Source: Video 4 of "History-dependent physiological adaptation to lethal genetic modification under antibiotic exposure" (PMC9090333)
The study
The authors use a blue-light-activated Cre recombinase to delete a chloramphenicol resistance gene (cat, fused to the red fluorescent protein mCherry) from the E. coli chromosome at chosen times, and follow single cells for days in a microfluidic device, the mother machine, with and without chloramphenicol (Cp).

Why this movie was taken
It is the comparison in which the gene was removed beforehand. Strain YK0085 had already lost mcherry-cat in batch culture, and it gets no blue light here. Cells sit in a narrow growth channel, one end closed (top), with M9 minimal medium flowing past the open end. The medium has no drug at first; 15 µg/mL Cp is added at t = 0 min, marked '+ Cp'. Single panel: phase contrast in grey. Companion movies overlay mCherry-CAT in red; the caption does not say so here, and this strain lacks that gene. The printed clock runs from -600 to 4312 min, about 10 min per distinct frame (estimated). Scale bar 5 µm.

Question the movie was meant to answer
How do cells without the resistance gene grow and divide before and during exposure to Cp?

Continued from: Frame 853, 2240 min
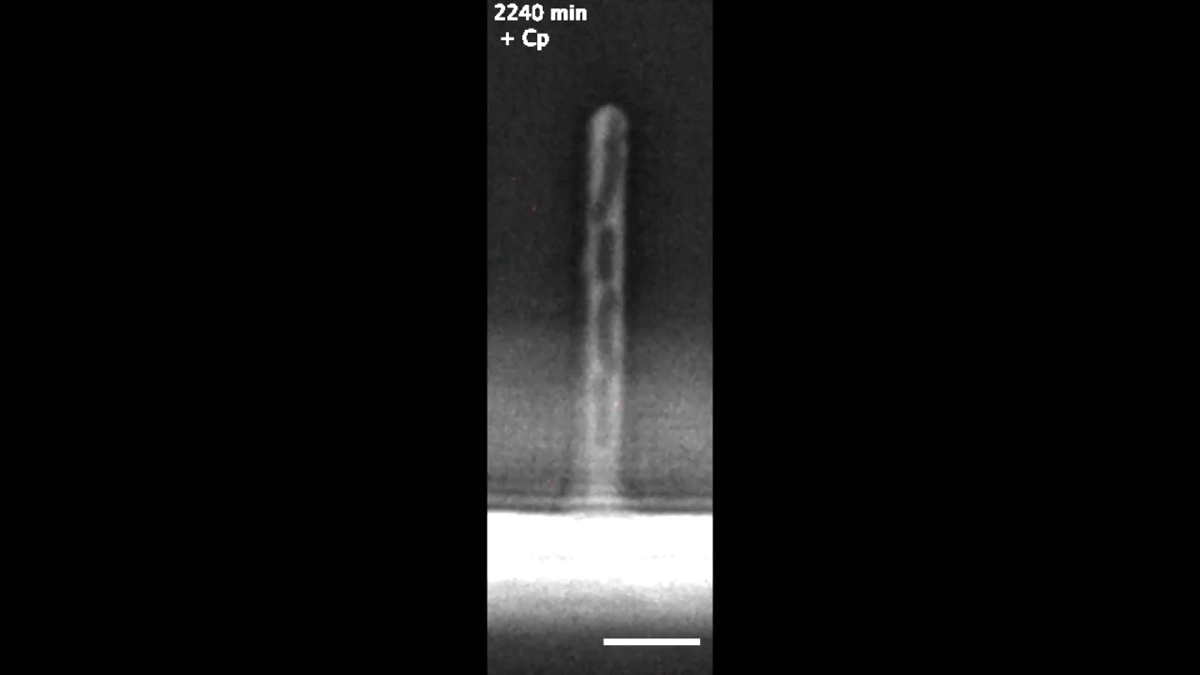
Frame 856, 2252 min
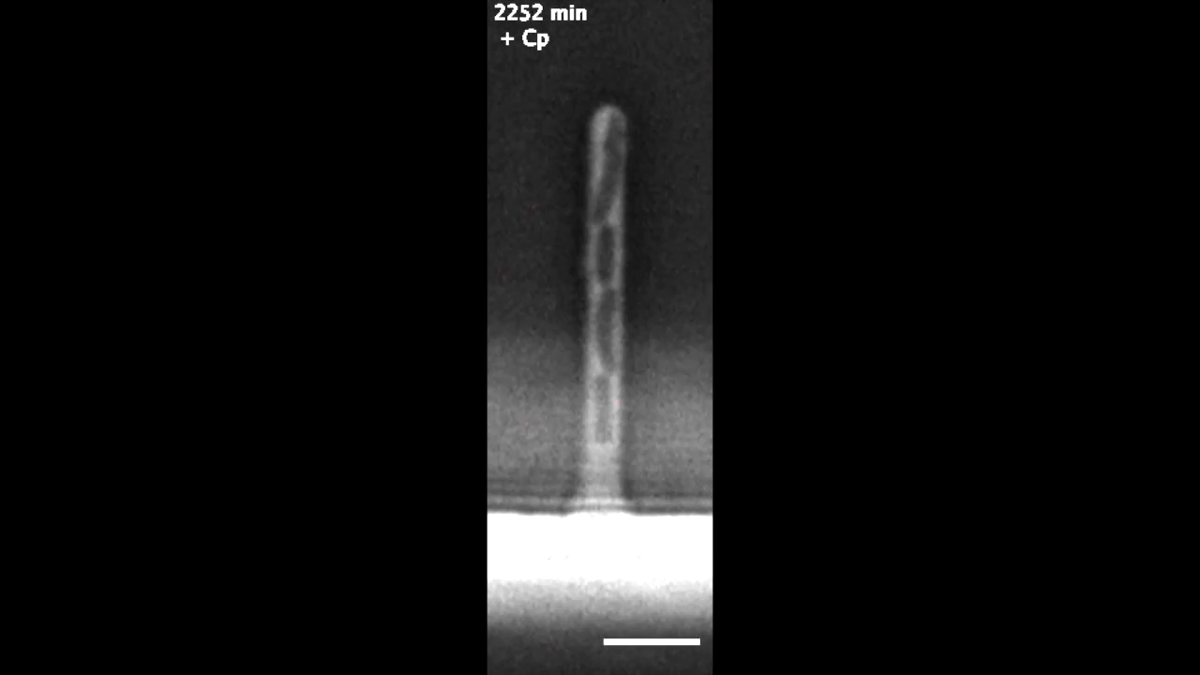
The four cells remain growth-arrested, with no sign of recovery. Over these 12 min none divides, leaves or visibly lyses, and the junctions between neighbours hold their places. At the pre-drug doubling time of 1 to 1.5 h, this file of about 17 to 18 µm would have lengthened by roughly 2 µm, so even this short interval rules out normal growth, though not very slow elongation. The arrest fits continued ribosome inhibition by chloramphenicol with no CAT to inactivate it.

As focus sharpens, the dark spot at the mother's outer end disappears and she appears as one continuous tilted rod, supporting blur rather than a septum. The outermost cell regains a distinct outline and a clear end. That end seems slightly farther from the opening, but its earlier blur explains this better than shrinkage. The cell is therefore still physically intact, which strengthens the case that its paleness was optical, but does not show that it is alive.

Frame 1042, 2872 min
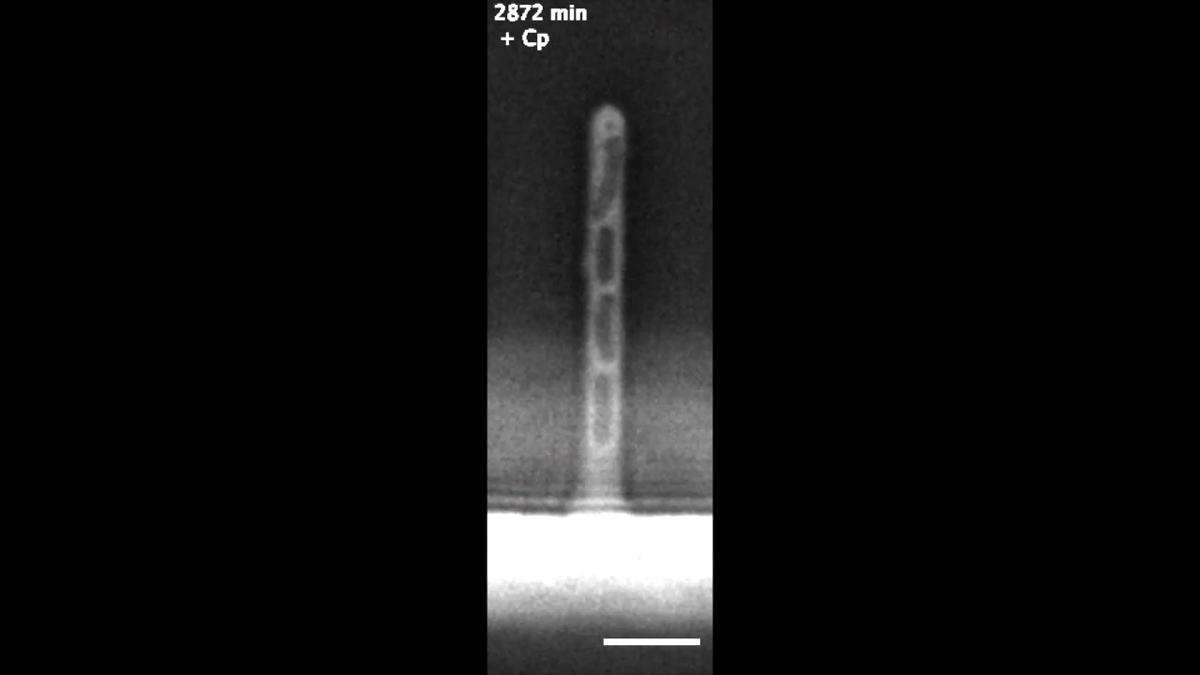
The cells are still growth-arrested, about 48 h into chloramphenicol, and two of the four now visibly deteriorate. Over 620 min, roughly seven to ten pre-drug doublings, none divides or leaves. From about 2450 to 2500 min the mother's phase-dense body draws back from the closed end, by about 1 µm in all by 2750 min, while her outer end stays put. Over the same hours she turns paler along her whole length, losing roughly a third of her contrast. The third cell follows: from about 2550 min its dense body shortens from about 3.9 to 3.3 µm, mainly from its outer end, and it pales more gently.

The second cell, between them, keeps its contrast and does not shrink, so a general focus change cannot explain this. A body that shrinks without becoming darker has probably lost dry mass, through breakdown of its own protein and RNA or a leaking envelope, with the cytoplasm pulling away from the wall. For the mother, tilting of one pole out of focus remains possible. The pale space she leaves holds a small dark spot, which could be a cell remnant or an optical ring; no division was seen to produce it. The fourth cell's free end stays put. No abrupt lysis is seen, and viability remains unknown.

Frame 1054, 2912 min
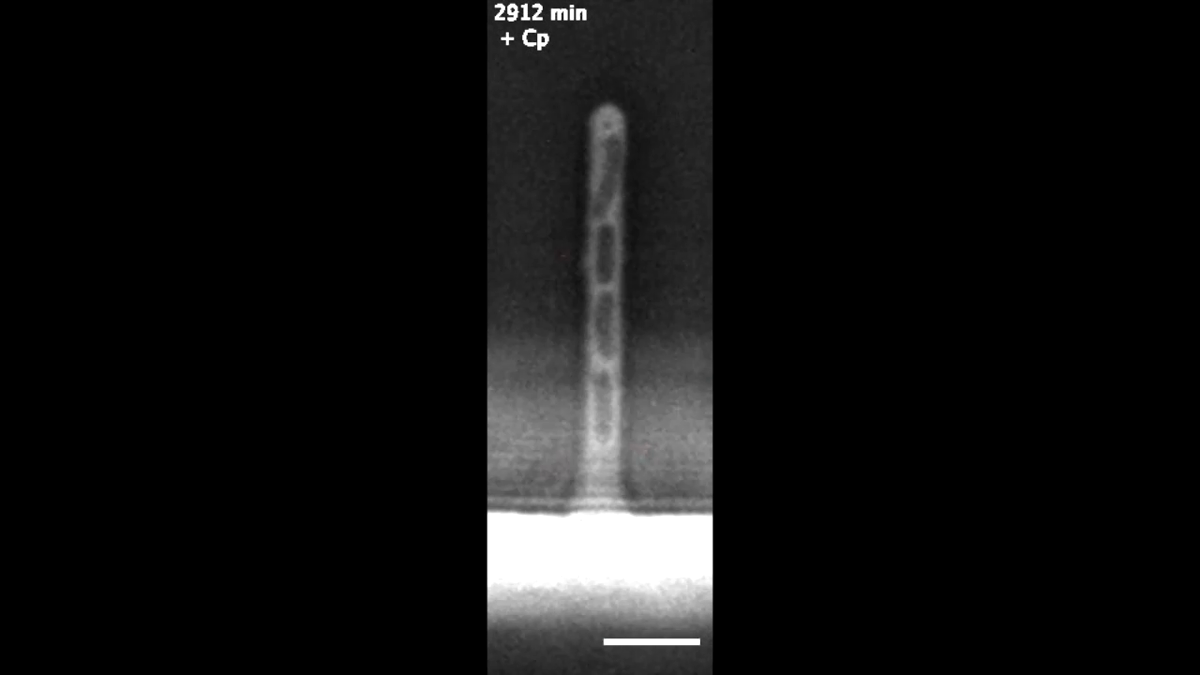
The four cells remain growth-arrested, now about 48.5 h into chloramphenicol. Over 40 min none divides, leaves or visibly lyses, and the junctions between neighbours hold their places. At the pre-drug doubling time of 1 to 1.5 h, the file would have lengthened by a third or more. Ribosome inhibition therefore probably persists, with no CAT to relieve it.

The mother's retreat neither advances nor reverses: the pale space at the closed end and its small dark spot stay in place as focus varies. That makes a passing blur less likely, but cannot separate cytoplasm shrinking from the pole from a steady tilt, or show whether the spot is a cell remnant.

The outermost cell ends this interval with darker patches near both ends and a slightly shorter-looking outline. Cytoplasm could be condensing toward its poles, but the paired patches are clear only now and its edges fluctuate with focus, so this is not yet evidence of shrinkage or death.

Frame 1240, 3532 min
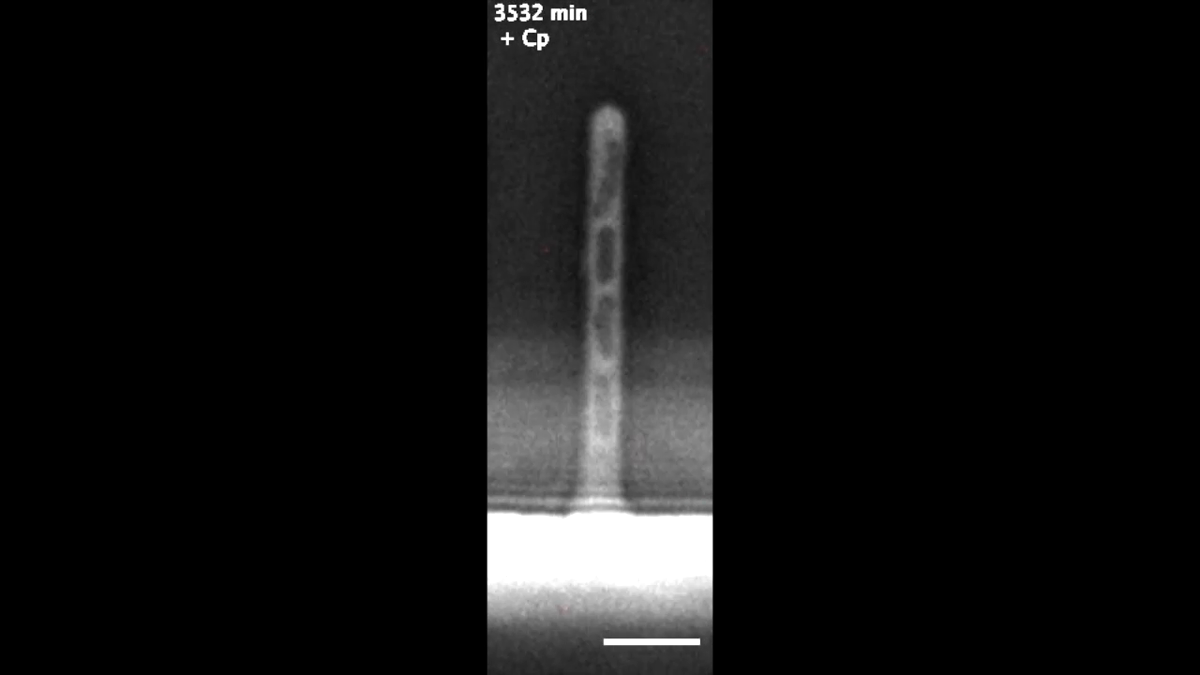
The four cells remain growth-arrested, now about 59 h into chloramphenicol. Over 620 min, roughly seven to ten pre-drug doublings, none divides or leaves. Ribosome inhibition without CAT probably still explains this. The third cell's dense body shrinks a little further, to about 3.0 µm by 3100 min, and then holds.

The outermost cell has become harder to distinguish from the medium, losing roughly a third of its contrast by 3350 min while the second cell keeps its own and its inner neighbours stay sharply outlined. Focus alone therefore explains its paleness less well than I argued at 2252 min. It may be losing dry mass through protein and RNA breakdown or a leaky envelope, as the mother and third cell appeared to do earlier, though a local focus difference or glare near the opening remains possible; no abrupt lysis is seen. The paired dark patches at 2912 min do not persist, so they do not support polar condensation.

The mother's retreat neither advances nor reverses, and the small spot beside her persists until 3432 min before blurring in the final view. Viability remains untested.

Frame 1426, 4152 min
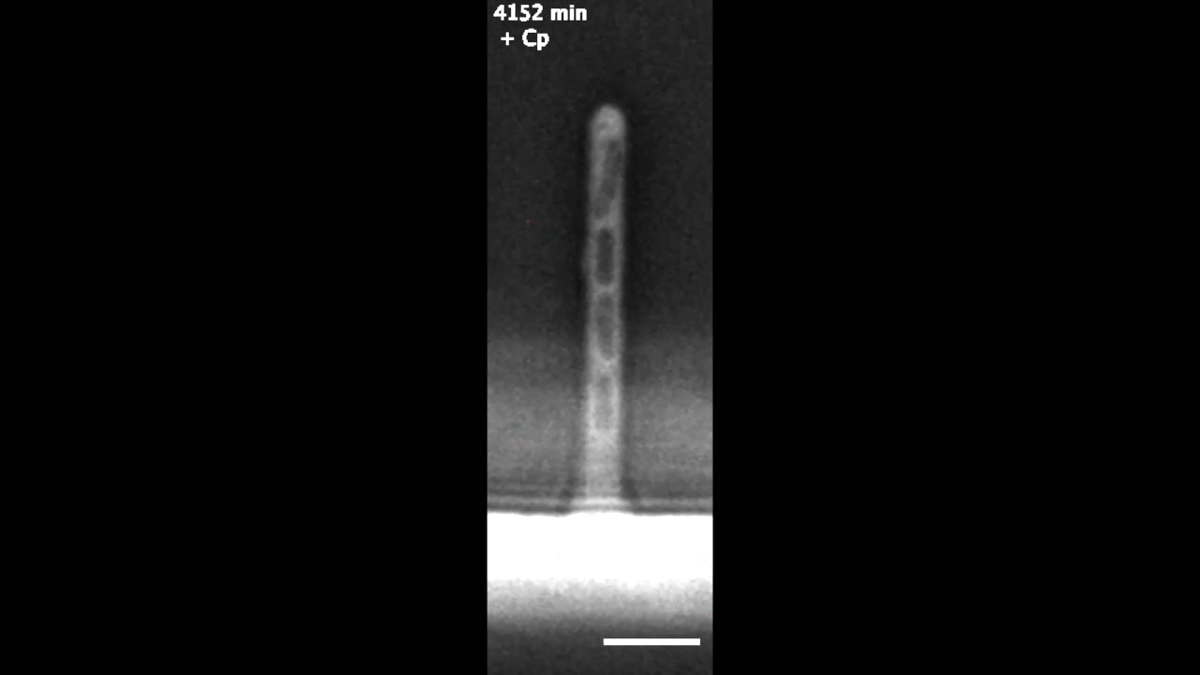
The four cells remain growth-arrested about 69 h into chloramphenicol. Over another 620 min, roughly seven to ten pre-drug doublings, none divides or leaves, and the junctions between neighbours stay in place. Without CAT they cannot acetylate the drug, so their ribosomes probably remain inhibited; no cell resumes growth, as a resistant variant might.

The outermost cell is still pale, but its sides and free end become distinct again by 4152 min, so its envelope has not visibly collapsed. That makes continuing loss of dry mass less certain than I suggested at 3532 min, although earlier loss remains possible. Its end looks a few tenths of a micrometre farther from the opening, which its blurred earlier edge could explain.

The mother's body stays withdrawn from the closed end, so that change looks lasting, but the small spot beside her is no longer clear. Intact rods fit bacteriostasis, yet arrested cells and dead cells that kept their walls would look alike here.

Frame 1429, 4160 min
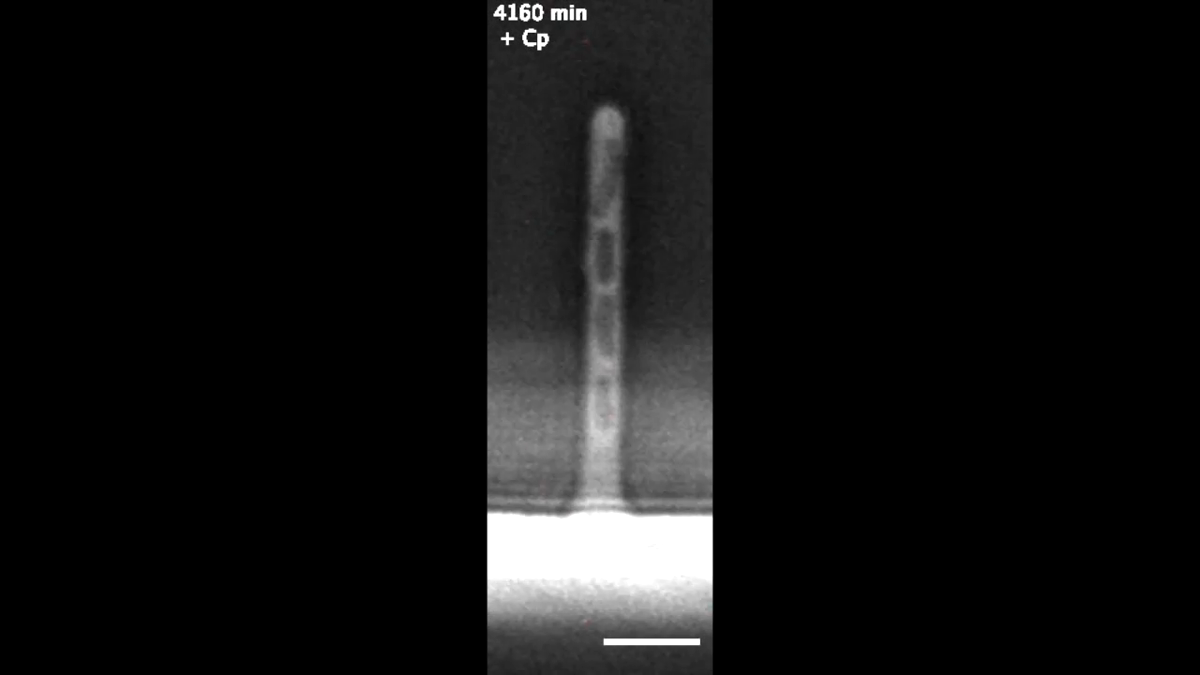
The four cells remain growth-arrested, about 69 h into chloramphenicol, with no visible change over these 8 min. None divides, leaves or lyses, and the junctions between neighbours and the outermost cell's free end hold their places within the blur of their outlines. At the pre-drug doubling rate the file would have lengthened by roughly 1 µm, so normal growth has not resumed, although very slow elongation would go unseen. Ribosomes probably stay inhibited because no CAT is present to inactivate the drug.

The outermost cell's outline softens again and its inner end looks darker, but its neighbours blur at the same time, so focus explains this better than cytoplasm condensing or leaking out. The mother's body is still withdrawn from the closed end. A faint speck over the outermost cell resembles the scattered background specks and is no evidence of mCherry-CAT. Viability remains untested.

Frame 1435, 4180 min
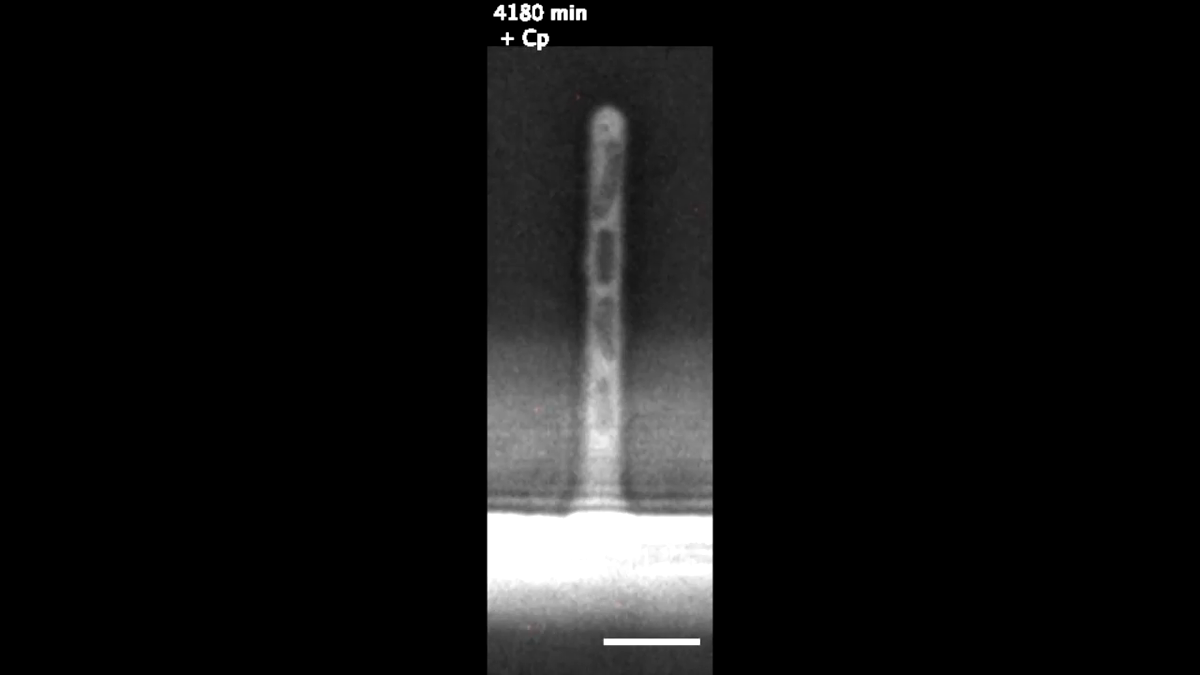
The four cells remain growth-arrested, nearly 70 h into chloramphenicol. Over these 20 min none divides, leaves or visibly lyses, and their junctions and the outermost cell's free end stay in place within the blur of their edges. Growth at the pre-drug rate would have lengthened the file by roughly 2.5 to 4 µm, so continued ribosome inhibition without CAT still fits.

As focus sharpens, the mother appears as one continuous tilted rod, still withdrawn from the closed end. A faint small spot is visible again in the pale space beside her, so its absence at 4152 min was probably optical. It could be a cell remnant or an optical ring.

The outermost cell keeps a darker patch near its inner end even as its neighbours sharpen, so the general blur I invoked at 4160 min explains it less well. Some cytoplasm may have condensed there, but local glare remains possible, and viability is untested.

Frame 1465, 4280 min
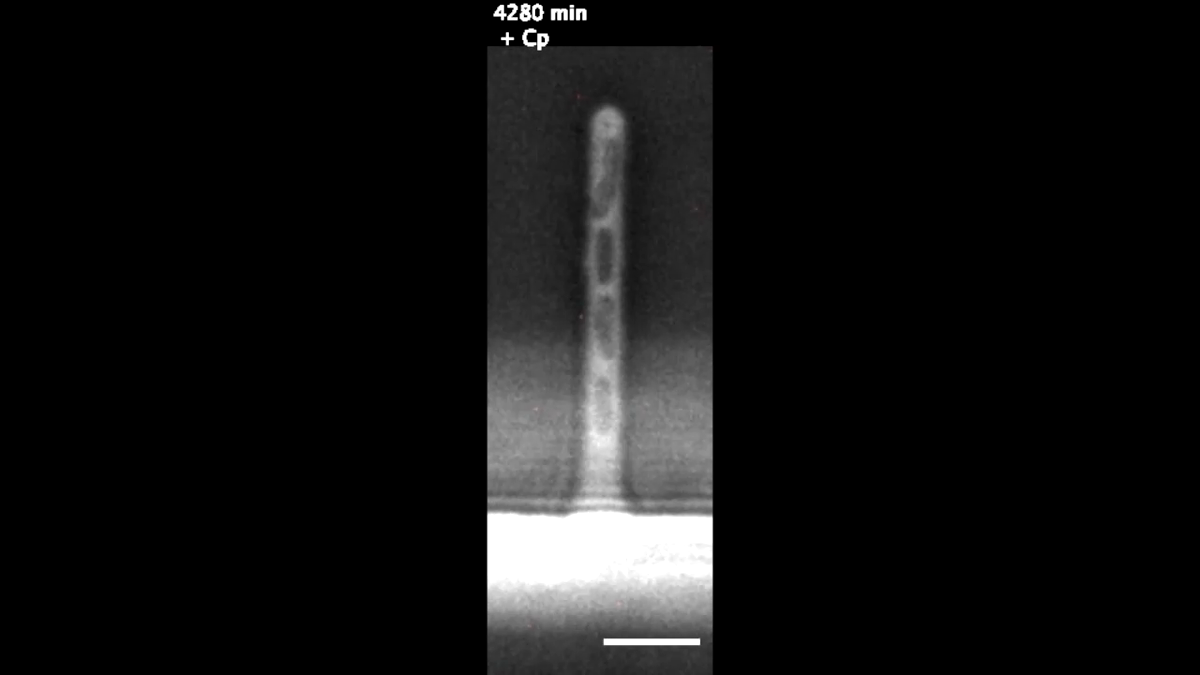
The four cells remain growth-arrested, now about 71 h into chloramphenicol. Over these 100 min none divides, leaves or visibly lyses, and the junctions and the outermost cell's free end stay in place within the blur of their edges. Before the drug, the same time was enough for the population to slightly more than double, so sustained ribosome inhibition without CAT still fits.

The outermost cell's darker inner patch fades by about 4232 to 4252 min and then returns, while the cell keeps a traceable outline. A patch that comes and goes is weak evidence for the cytoplasmic condensation I raised at 4180 min, and focus or glare could account for it.

The mother stays withdrawn from the closed end, with the small spot still beside her. Her outer half looks darker than the rest in the latest views, but this is too recent and faint to call a constriction or a redistribution of cytoplasm. Viability remains untested.

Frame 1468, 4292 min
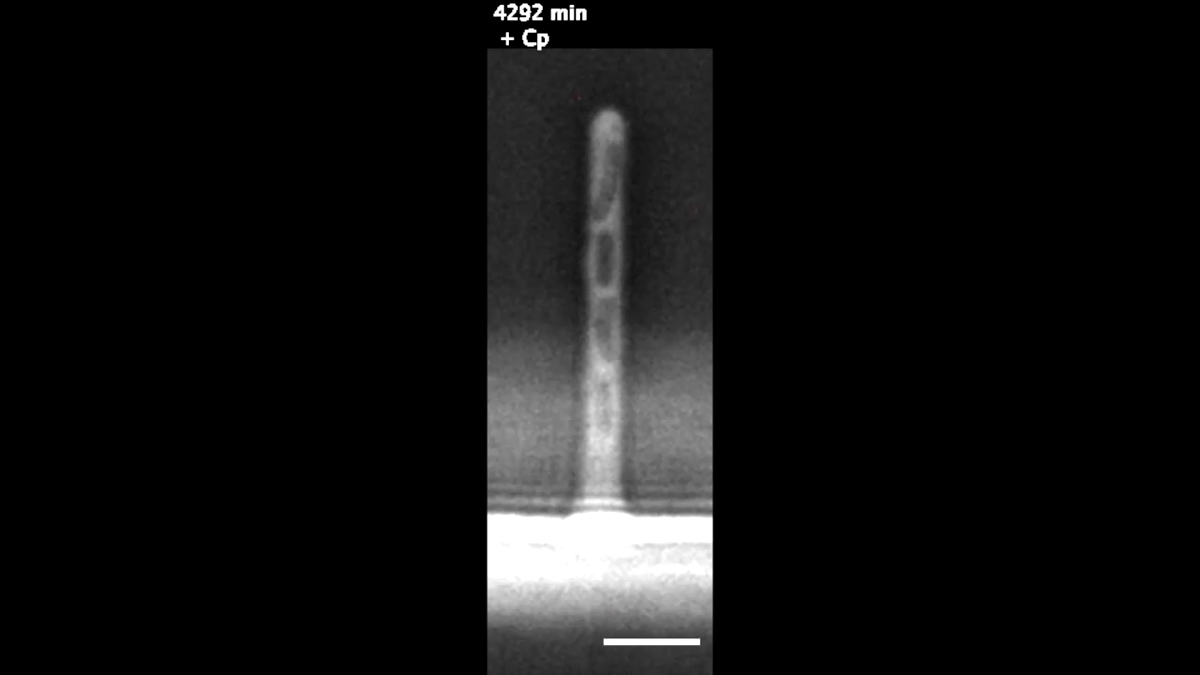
The four cells remain growth-arrested, about 71.5 h into chloramphenicol. Over these 12 min none divides, leaves or visibly lyses, and the junctions between neighbours stay in place once a slight shift of the whole channel is allowed for. Growth at the pre-drug rate would have lengthened the file by roughly 2 µm, so ribosomes probably remain inhibited, with no CAT to inactivate the drug.

The mother is still withdrawn from the closed end and looks more evenly dense along her length, so the darker outer half noted at 4280 min was probably not a constriction or a redistribution of cytoplasm. The small spot beside her is no longer distinct, as has happened before with focus.

The outermost cell's inner patch fades and its outline nearly merges with the medium, while the second cell stays sharp. Lower dry mass could contribute, but its outline has returned after similar fading, so this shows neither lysis nor death.

